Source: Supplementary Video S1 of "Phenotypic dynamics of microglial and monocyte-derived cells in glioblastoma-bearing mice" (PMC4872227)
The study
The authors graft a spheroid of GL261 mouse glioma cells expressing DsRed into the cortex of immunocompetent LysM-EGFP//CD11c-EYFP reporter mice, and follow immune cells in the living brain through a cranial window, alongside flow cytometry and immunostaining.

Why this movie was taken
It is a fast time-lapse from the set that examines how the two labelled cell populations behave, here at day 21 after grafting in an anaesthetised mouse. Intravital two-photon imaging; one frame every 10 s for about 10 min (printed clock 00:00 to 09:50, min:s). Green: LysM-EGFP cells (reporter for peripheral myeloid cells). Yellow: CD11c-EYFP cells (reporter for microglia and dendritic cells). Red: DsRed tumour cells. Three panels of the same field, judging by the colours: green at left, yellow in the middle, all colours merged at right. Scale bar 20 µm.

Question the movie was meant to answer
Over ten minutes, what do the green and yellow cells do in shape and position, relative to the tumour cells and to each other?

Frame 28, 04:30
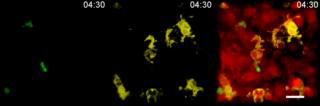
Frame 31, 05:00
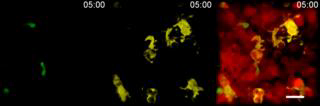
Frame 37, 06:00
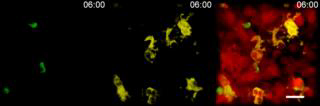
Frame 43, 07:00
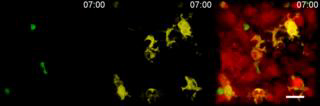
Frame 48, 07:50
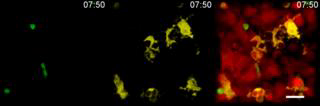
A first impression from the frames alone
The central CD11c-EYFP cell builds two different enclosures in sequence: a DsRed-positive shell, then a ring around a DsRed-poor gap. Seen: the lower body resolves into a rim around a DsRed-positive object 10-12 µm wide by about 04:00-04:30. A side process starts at about 05:00, and with a second arm it closes a ring about 5 µm wide around a DsRed-poor space by 08:40. The ring stays closed to the end while the shell persists. The dark gap was there before the arms reached it. Inference: one cell may hold tumour material at one pole while wrapping an unlabelled structure at the other, such as a capillary, an unlabelled immune cell, a dying tumour cell that has lost DsRed, or matrix. Slow, directed closure over more than three minutes differs from the 10-30 s probing elsewhere in the field. Arms crossing at different depths remain possible.

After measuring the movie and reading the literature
Tumour immune cell's two arms form a ring
In one living mouse brain tumour, one yellow-labelled immune cell already draped over tumour material slowly grew two arms that met, at least in projection, around a small dim gap that was there beforehand; whether the ring holds anything was not tested.

The tests that would decide the strong claim, a z-stack to show that the arms touch and a label for what lies inside, cannot be run on this movie. What follows is one event in one cell.

Glioma-associated microglia drape themselves over tumour cells, and the source paper says so of these very cells (legend; Fig. 2a). The question is whether the central cell also builds a second, different enclosure.

Two arms do meet in projection. The enclosed-hole depth is at most 8 grey levels for 49 frames, then 23-42 to the end: closure at about 08:10 around a lumen of about 24-28 µm2. The lower arm starts near 03:50, earlier than the reader thought, and advances about 1.3 µm/min. The gap was DsRed-poor before they came and stayed so (R-G 46-57, tumour 136-156). Growth is steady: rank correlation with time is 0.99 and 0.91 at the arms, whereas 53 of 84 process sites show little trend. Yet 4 of the 8 steadiest sites are on two other cells, so this is a minority behaviour and not this cell's alone.

Several results count against a special reading. Eight enclosed holes in this field last at least five frames; the ring is one of them. The shell was not built at 04:00-04:30: its rim with red inside is visible in frame 1, and the overlying EYFP then fades. Its EYFP-free hole is only 5 px at most, and at one common threshold it overlaps the ring in two frames. The red inside does not exceed nearby tumour, so captured material is not proven. Red sharpness and frame difference rise slightly at frames 51-53, so a small focus change is possible, although the ring closed one frame earlier. The lower pole loses EYFP as the upper gains; tested as transfer, the detrended signals do not support it.

The full pattern appears in neither other movie. Video S3 has an EYFP cell with two loops, both tumour-red; in Video S2 arms straddle a dark gap and withdraw.

The nearest paper opened, PMC7250868, counts about 15 phagocytic cups per activated microglia per 30 min, one lasting about 4 min. Zebrafish microglia make many cups but usually complete one at a time; our movie does not test this, because sealing is not shown. What remains new is one timed closure beside a tumour wrap in living glioma. The lumen may well be ordinary interstitial space. I call it a modest new case of a known kind.

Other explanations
1. Arms crossing at different depths, or focus change revealing a loop. For: lower-pole EYFP halves while the upper gains; red sharpness and frame difference rise at frames 51-53. Against: closure at frame 50 precedes it, the lower arm grew for over four minutes before, red field total stays within about 5%, other EYFP cells do not share one direction (0.81-1.19). 0.25.
2. EYFP-poor window or nucleus inside one flat cell. Against: the gap lay outside the cell before the arms arrived. 0.05.
3. As a reading of the lumen, ordinary interstitial space with no object. For: dark spaces and other lasting holes are common here; Video S2 straddling and withdrawal. 0.5.
4. Capillary: calibre fits; no plasma dye in this movie. 0.1.
5. Macropinocytic cup or ruffle: large and not shrinking, not excluded. 0.1.
6. Compression artefact: ring is seen in both panels for 11 frames. <0.03.
Readings 3-5 concern the lumen and are not exclusive of 1.

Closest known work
PMC4872227 (source, opened): same wrapping of tumour cells by these cells; the DsRed-poor ring is not described in what I read.
PMC7250868 (nearest for the ring; opened, passages): two-photon of microglia in spinal cord slices, claw-like phagocytic cups at soma and processes, 15 per cell per 30 min on the injured side (6 cells), one forming and retracting over about 4 min. Same: several cups per cell on a minute scale. Differs: nerve injury, slice, no tumour. Left as new: only this one timed closure beside a tumour wrap in living glioma.
PMC9674339 (opened, passages): zebrafish microglia make many cups, 40% aborted, and usually complete one engulfment at a time. Our movie does not contradict it, since sealing is not shown.
PMC5124743 (opened, passages): zebrafish microglia contact U87 and U251 glioblastoma cells without engulfing them.
PMC6816183 (opened, passages): same group and reporters, cell contacts only.
PMC8355319 (abstract only): macropinosomes from colliding ruffles.

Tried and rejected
Rarity of lasting rings: tested and withdrawn, 8 holes last >=5 frames. EYFP transfer from shell to arms: raw r=-0.86, sum varies 4%, but detrended r=-0.06 and step r=+0.32, so not evidence. Directed growth versus probing, previously untested: partly supported, 8 of 84 sites above 0.8, half of them on this cell; sites overlap cells and frames are autocorrelated, so descriptive only. Focus step: a small change at frames 51-53, after closure. R-G unmixing limited by blocky chroma. Automatic lumen counting in the other movies was unreliable, so they were judged by eye. Cannot be run: z-stack, plasma dye, object label, acidification.

